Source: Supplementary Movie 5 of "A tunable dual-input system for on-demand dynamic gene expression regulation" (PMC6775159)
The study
The authors build a gene switch for mammalian cells with two drug inputs. Doxycycline (Doxy) turns on transcription; trimethoprim (TMP) stabilises a protein carrying a destabilising domain (DD). They test it in culture and under computer feedback in a microfluidic chip.

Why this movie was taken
It is a control run with a changing target. Mouse embryonic stem cells (EF1a-rtTA_TRE3G-DDmCherry) carry DD-tagged mCherry, were pre-treated with Doxy/TMP and are imaged every 60 min. Top left: greyscale cell image (unlabelled, probably phase contrast). Top right: fluorescence, presumably mCherry, with clock (-120 to 1320 min). Middle plot: measured fluorescence (red) and target (blue), normalised to the calibration average. Bottom plot: input (black), presumably 1 for Doxy/TMP and 0 for plain medium. Before time 0, Doxy/TMP is continuous (calibration); afterwards the computer gives Doxy/TMP when fluorescence is below target and plain medium when above. The target is a staircase, 50% then 70%. No scale bar.

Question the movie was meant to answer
How does cell fluorescence behave relative to a changing target when both drugs are switched together?

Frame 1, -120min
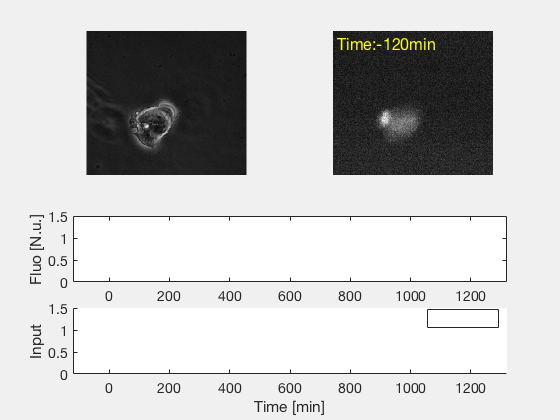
These mouse embryonic stem cells hold their mCherry level by balancing synthesis against destruction, and each drug acts on one side of that balance. The EF1a promoter drives rtTA, which binds the TRE3G promoter and activates transcription only when it carries doxycycline. The mCherry made from that transcript has a destabilising domain that, in other work, stays poorly folded and sends the protein to the proteasome unless trimethoprim binds and stabilises it. Withdrawing both drugs should therefore stop new mRNA production and speed up loss of existing protein, although leftover mRNA and slow mCherry maturation should delay the response in either direction. The experiment asks whether switching both drugs together can bring the cells down to 50% of their induced level and then up to 70%.

For now the cells are in the induced state, at the start of calibration. They form one small, compact, domed colony with a bright phase edge, typical of mESCs, and mCherry is above background across it, so the pre-treatment worked. Expression is uneven: one spot at the colony's edge far outshines the diffuse remainder. It could be a high-expressing cell, but small round bodies at that edge make a rounded or dying cell possible too. No fluorescence value is plotted yet.

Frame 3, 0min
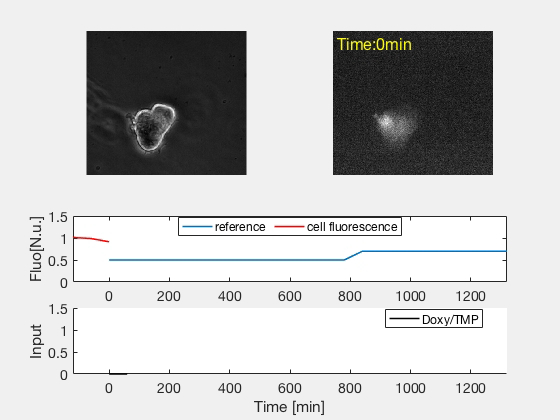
The cells have kept most of their mCherry through calibration, but their average is not perfectly steady: the trace slips from about 1.0 to 0.92, mostly in the second hour, while Doxy/TMP should still be present. This precedes the first plotted plain-medium step, so drug withdrawal does not explain it. The second-hour fall lies in the diffuse signal, which weakens by about a fifth against the background noise, while the colony's footprint grows by about an eighth and its summed signal hardly changes. Spreading of the same protein over a larger area is therefore a likelier cause than destruction, though bleaching or a focus shift could add to it. The bright edge spot dims mainly in the first hour, when the average barely moves, so it is not the main source.

The colony meanwhile reshapes into two smooth-edged lobes separated by a notch, showing that its cells are rearranging while staying tightly joined, as expected of cohesive mESCs.

At time 0 the cells sit well above the 50% target, so the controller switches to plain medium. Both synthesis and protection of DDmCherry should now start to fall, but their effect is not yet visible.

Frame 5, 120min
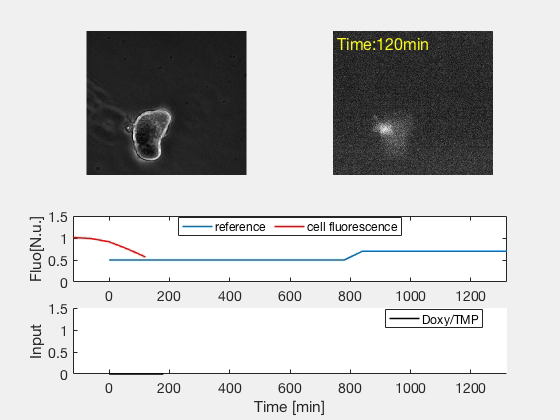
The cells are now clearing DDmCherry quickly. With both drugs withdrawn, their fluorescence falls from 0.92 to about 0.75 after one hour and 0.57 after two. If decay were exponential toward zero, that would be a half-life of roughly three hours. The colony's footprint barely changes in these two hours, so spreading does not explain the fall. Growth dilution would be too slow, since mESC doubling times range from about 13 to 34 h (PMC4715829), and stopping transcription would not remove ordinary fluorescent protein, whose half-life exceeds 20 h (PMC6660218). Loss of TMP protection, followed by proteasomal destruction, is therefore the likeliest main cause. The study's Doxy-only control colony fits this: it holds near 1.0 for its first hour in plain medium and takes until 300 min to halve.

The loss is uneven: diffuse mCherry falls by about 40%, while the spot beside the small round bodies loses only about a fifth. That fits a dying cell or debris that degrades protein poorly, but a high expresser remains possible.

The colony's upper notch smooths out as it becomes bean-shaped, so its cells keep rearranging while attached. Still just above target, they remain in plain medium.

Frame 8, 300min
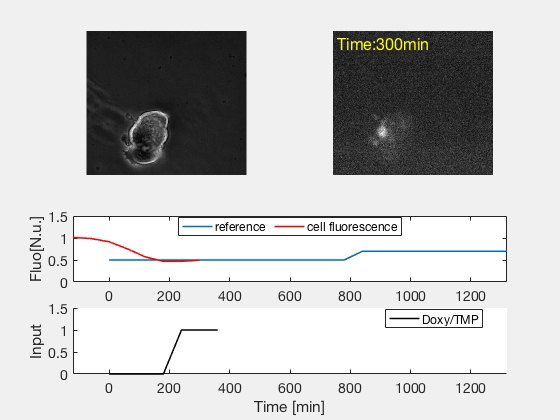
The cells have stopped losing DDmCherry and begun a very slow recovery. Fluorescence crosses the target and reaches about 0.47 at 180 min, prompting a return to Doxy/TMP. It stays flat over the next hour, then edges up to nearly 0.5 by 300 min. The early stop fits TMP acting directly on protein: it can protect surviving and newly made DDmCherry without waiting for transcription. Doxycycline must first rebuild the mRNA pool, and the new protein must then fold and mature, which probably explains the weak rise. With both drugs returned together, their effects cannot be separated. A persistent bright fraction could also contribute to the plateau.

That bright spot remains at the colony's edge, while diffuse signal elsewhere is faint, so the average hides unequal cells. A second, weaker spot coincides with a small round body outside the colony, probably a shed dying cell or fragment still containing mCherry. The colony's side notch deepens, then largely closes as the cells round up together.

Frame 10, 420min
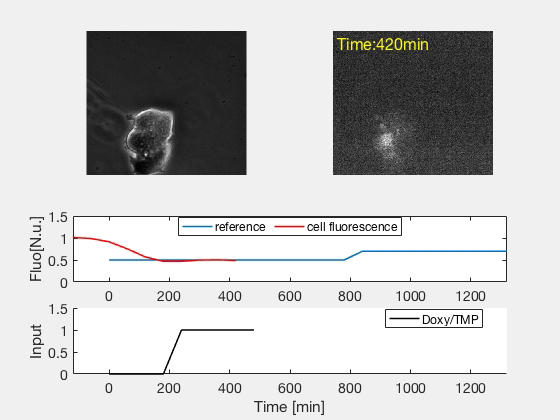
The cells are holding close to half of their induced mCherry level on average, but the colony is probably already making more of it. Fluorescence reaches about 0.50 at 360 min, then eases to just under target at 420 min, so the controller keeps both drugs on. In that last hour the colony's visible footprint grows by about a third, far faster than cells can multiply, so they are flattening and spreading. The summed mCherry in view rises by roughly 10 to 20% while the average slips, so thinning hides some of the new synthesis.

The recovery is still much weaker than the earlier loss: three hours of withdrawal nearly halved the signal, whereas about four hours of drug have barely raised the average. Rebuilding of mRNA probably explains part of this. TMP itself may explain more: once stabilised, a protein approaches a new level slowly, and the reference level of 1 is a large pool accumulated over a long time.

The spreading colony elongates into unequal lobes and reaches the edge of the field, so the average may now miss some cells. The brightest mCherry broadens, lies inside one lobe and travels with it. This favours living high expressers attached to their neighbours over the dying cell or debris I suggested earlier, though overlying material cannot be excluded.

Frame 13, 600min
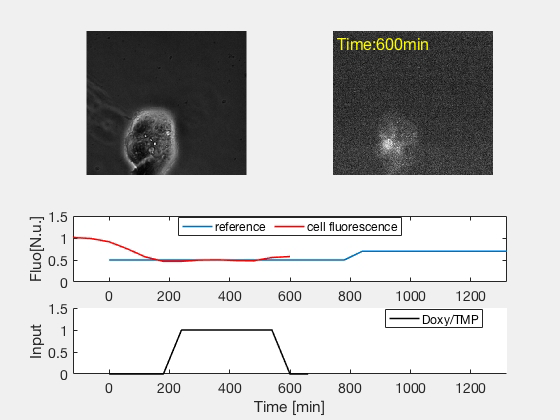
The cells finally show a clear rise in average mCherry after the drugs' return, and pass their target. DDmCherry is still just under 50% at 480 min, rises to about 0.56 by 540 min, and creeps to 0.58 by 600 min. The colony finishes spreading at about 480 min, with roughly twice its starting footprint, and the average climbs only afterwards. From 360 to 540 min the summed mCherry in view grows by about a third to a half, so the long plateau was partly synthesis spread over a widening colony.

mRNA rebuilding and mCherry maturation alone probably do not take five hours: maturation needs about an hour in bacteria (PMC3796512), and the study's Doxy-only control colony rises clearly within about three hours of its drug's return. TMP-stabilised protein has a larger pool to refill, so its fractional rise should be slower, although that is a comparison of single colonies.

Crossing the target sends the cells back to plain medium. The last small gain may come from leftover mRNA, although the input appears plotted one step ahead, so some of that hour may still have been under drug.

Diffuse mCherry accounts for the rise, while the bright patch barely changes and falls to under a fifth of the signal. Many small refractile bodies now scatter through the colony, perhaps vacuoles or fragments of dying cells. The lobes merge into a rounder mass, though a lower cleft remains.

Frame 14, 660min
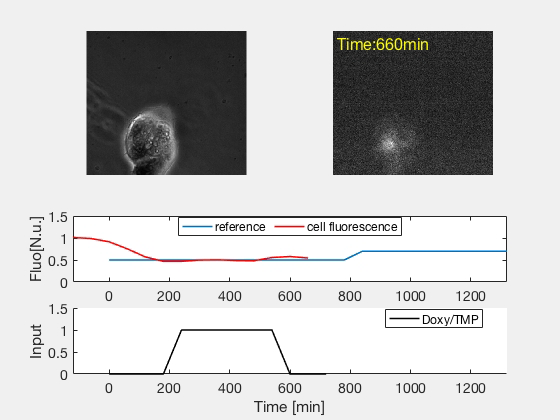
The cells have stopped gaining DDmCherry and perhaps begun to lose it: fluorescence slips from about 0.58 to 0.55, still above the 50% target, so the controller keeps them in plain medium. The direction fits renewed degradation without TMP, but one small step could also be measurement noise. Any loss is much gentler than in the first hour after time 0, when the signal dropped by nearly a fifth. At time 0 synthesis had long been balanced by loss; now the recent pulse may have left much mRNA relative to a protein pool that is only partly refilled, so continuing translation could replace most of what the proteasome removes. The Doxy-only control colony likewise keeps rising for about two hours after its drug stops, which supports leftover mRNA or residual drug.

Diffuse mCherry weakens slightly while the bright patch holds, but the patch supplies under a fifth of the colony's signal, so the average still rests mainly on the diffuse cells. The compact colony draws in from its upper side, leaving a pale fringe that may be a thin cell margin or out-of-focus dome. A cleft still marks off the lower lobe, so the earlier merging was incomplete.

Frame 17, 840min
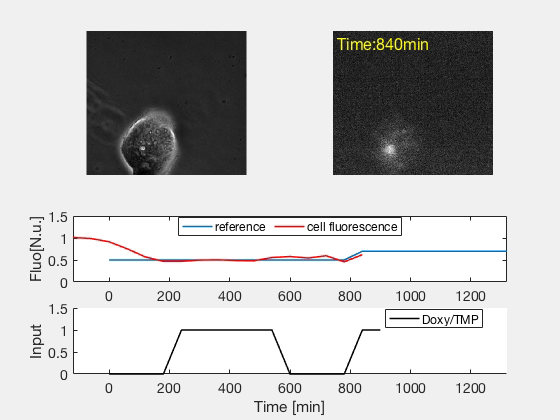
The cells are probably still losing and regaining DDmCherry, but the recorded swings are too abrupt to be turnover alone. In plain medium fluorescence rises to about 0.60 at 720 min, so the small dip at 660 min was weak evidence of degradation. It then drops to 0.47, which brings the drugs back, and reaches 0.62 within an hour as the target steps to 70%. TMP could rescue protein quickly if mRNA from the last pulse survives, but the previous recovery took about five hours. The bright patch and the diffuse signal fall and rise together by similar fractions while the colony's footprint stays constant. A shared change in focus or illumination could do this and probably exaggerates the dip and rebound.

The cells close the visible cleft and form one smooth, compact mass. Among the small refractile bodies, one at the bright patch becomes large and highly refractile between 720 and 780 min and stays so at 840 min. The patch had already been bright for hours over plain cells, so that body did not create it. A high-expressing cell may be rounding up or dying there, or debris may simply lie over it.

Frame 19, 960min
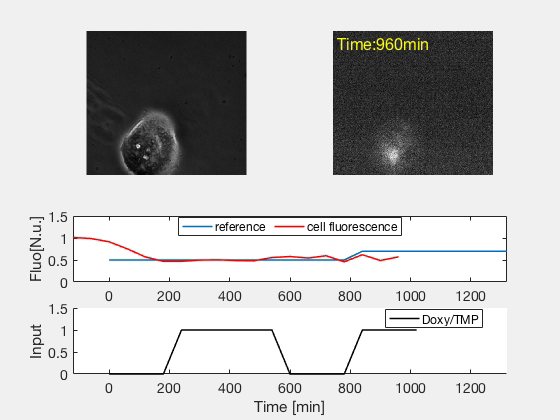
The cells are not yet approaching the new 70% target, even though Doxy/TMP stays on throughout. Fluorescence falls from about 0.62 to 0.49 in one hour, then recovers to 0.58. Loss that fast under continued TMP is hard to explain by proteasomal destruction, so the 0.62 peak was probably inflated by focus or measurement error rather than a quick TMP rescue of protein. Two hours of drug leave no clear net gain, which fits the long delay after the first return of drugs, with mRNA probably still rebuilding.

The colony stays compact, and an internal curved ridge becomes clearer, probably as the cells dome or fold over one another. Two bright, refractile bodies now stand out where one dominated before. The brightest mCherry lies over the lower one and spreads into a broader glow, so refractility alone does not predict brightness. The pair could be dying cells, fragments of one or rounded dividing cells; this spacing cannot decide.

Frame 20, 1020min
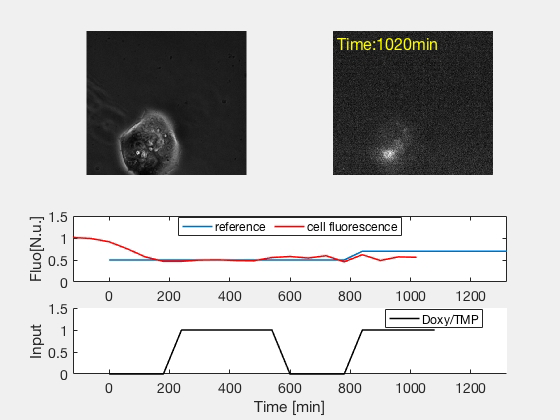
The cells are holding their mCherry level but still not climbing toward 70%: about three hours after Doxy/TMP returned, fluorescence is flat at roughly 0.57. The colony's footprint is steady now, so spreading does not hide a rise as it did during the first recovery. TMP should already be protecting DDmCherry, so the plateau probably means that new synthesis only just replaces what growth and remaining turnover remove, while the large stabilised pool refills slowly. The first return of drugs took some five hours to produce a clear rise, so this lag is not yet evidence that the cells cannot reach the target.

The steady average hides a change in where the signal lies. The diffuse glow shrinks, while a weaker arm of mCherry extends from the bright patch across the colony. A cluster of refractile bodies now gathers in the colony's middle beside the larger pair, and the patch and arm roughly follow them. They may be dying cells or fragments that retain mCherry or autofluoresce, or rounded living cells; a focal shift could sharpen both images. Their spread along the colony makes a single dividing pair a less complete explanation.

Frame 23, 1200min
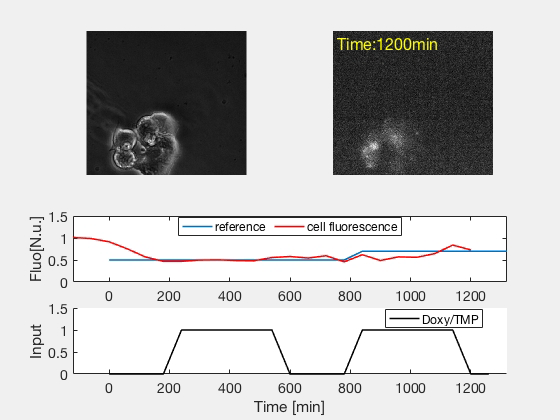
The cells finally climb past the 70% target and overshoot it. Fluorescence rises from about 0.57 to 0.65 at 1080 min and 0.84 at 1140 min, roughly five hours after Doxy/TMP returned. This repeats the length of the first lag, but without a widening colony, so slow refilling of a TMP-stabilised protein pool, with some mRNA rebuilding, is the better shared explanation. Diffuse DDmCherry strengthens through the colony, so more than the bright patch contributes. The last jump is larger than the images suggest: against the background noise, diffuse and patch signals rise by only about 10 to 20%, so reshaping may inflate the plotted average.

The controller then gives plain medium, and the signal falls to about 0.73. That is the expected direction without TMP, but the bright patch loses about a third of its peak as it splits while the diffuse signal holds, so degradation is not shown here.

The colony's cells round up and part over the same two hours. Its smooth edge becomes ragged at 1140 min, with a flat spiky protrusion; by 1200 min two large rounded bodies bulge out beside a deep cleft. The brightest mCherry goes with them, and a second patch marks the upper lobe. They may be dividing, stressed or dying cells. The Doxy-only control colony also shows rounded bodies, at 900 min, and is smoother an hour later, so such rounding is neither special to joint switching nor necessarily fatal.

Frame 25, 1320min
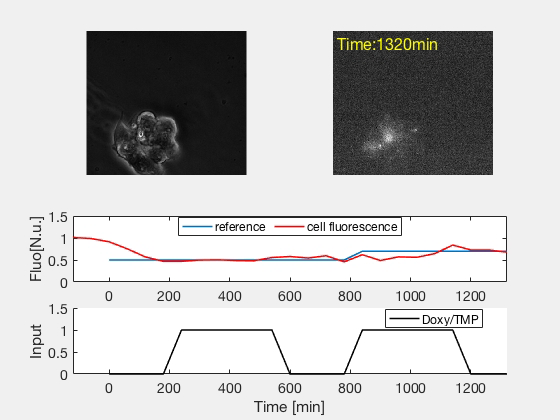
The cells lose DDmCherry only slowly under plain medium and end close to the 70% target: fluorescence holds near 0.73 at 1260 min, then slips to about 0.68. About three hours of withdrawal have removed roughly a fifth of the peak, against nearly half in the three hours after time 0. mRNA from the recent pulse, high relative to a partly refilled protein pool, could again offset degradation, although cell reshaping makes such small changes uncertain. In the last hour both the diffuse signal and the patch weaken, which fits renewed loss better than the previous step did.

The two rounded bodies merge in outline into one tapered form by 1260 min, which spreads against the colony as the deep cleft closes. Respreading living cells fit this better than dying ones, perhaps after division. The brightest mCherry now lies with small refractile bodies in the upper lobe, where debris remains possible.

Overall, joint drug switching brings the average near both targets, but each rise takes about five hours. The large overshoot came within one hourly step while the drugs were still on, so coarse sampling and a measurement jump matter as well as slow turnover. Falling just below 70% at the end, the cells have not shown they can hold it.

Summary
These mouse embryonic stem cells set their mCherry level by making DDmCherry under doxycycline-activated rtTA and by destroying it, presumably in proteasomes, when TMP does not protect it. Under both drugs from -120 to 0 min, fluorescence drifts from about 1.0 to 0.92, largely as the colony widens. In plain medium it falls quickly, to 0.57 at 120 min and 0.47 at 180 min. Once the drugs return, loss stops but the average stays near 50% for about five hours, then reaches 0.58 by 600 min. In plain medium again, it wavers between 0.55 and 0.60 before a sharp dip to 0.47 at 780 min. The drugs return and the target rises to 70%. The cells linger mostly near 0.5 to 0.6, climb to 0.84 at 1140 min, then ease to 0.68 at 1320 min without drugs. The slow rises probably reflect a TMP-stabilised pool that refills slowly, with some mRNA rebuilding; in the first, spreading also hides new protein. The colony's visible footprint doubles by about 480 min, mostly by spreading, reaches the field edge, then stays steady until its cells round up and part from 1140 min.

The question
When both drugs are switched together, the cells' average follows the changing target, but loosely and late. It comes down to 50% within three hours (0 to 180 min) and stays close to it until 480 min, then runs mostly above it until 720 min. After the step to 70%, it lags until about 1080 min, overshoots at 1140 min within one hourly step while the drugs are on, and returns near target by 1260 to 1320 min. It tracks the staircase better than the study's Doxy-only control colony, which falls more slowly and swings between about 0.35 and 0.83; the study's tabulated absolute error is half as large here (1.99 against 3.99). The movie therefore answers partly. It shows one colony, cut off by the field edge, with a faint and uneven signal and jumps at 780 to 900 min that may be measurement error. The 70% level is held too briefly to establish regulation, and the two drugs' effects cannot be separated within this movie.

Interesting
First, the cells lose mCherry much faster after time 0 than in later withdrawals. After a pulse, mRNA may be high relative to a partly refilled protein pool and keep replacing what is destroyed; before time 0 the two had long been in balance. The Doxy-only control colony even keeps rising for about two hours after its drug stops. I am moderately sure of the difference, less of its cause. Measuring mRNA and blocking translation after short and long pulses would test this.

Second, one bright patch loses only about a third of its signal in the first withdrawal, while diffuse mCherry halves. It could be high expressers, poor degraders or dying cells, but it holds about a quarter of the signal at most and so does not set the average alone. It was bright for hours before a large refractile body appeared in it. Single-cell tracking with a constitutive reporter, a viability dye and a proteasome inhibitor could separate these.

Third, the smooth colony turns ragged and lobed from 1140 min. This could mean division, stress or early loss of naive, dome-like character. The shape change is clear, its meaning uncertain; rounded cells also appear in the Doxy-only control at 900 min and are mostly gone an hour later, so rounding need not be lasting or specific to joint switching. E-cadherin, Nanog and caspase staining, with constant-drug and no-drug controls, would help.

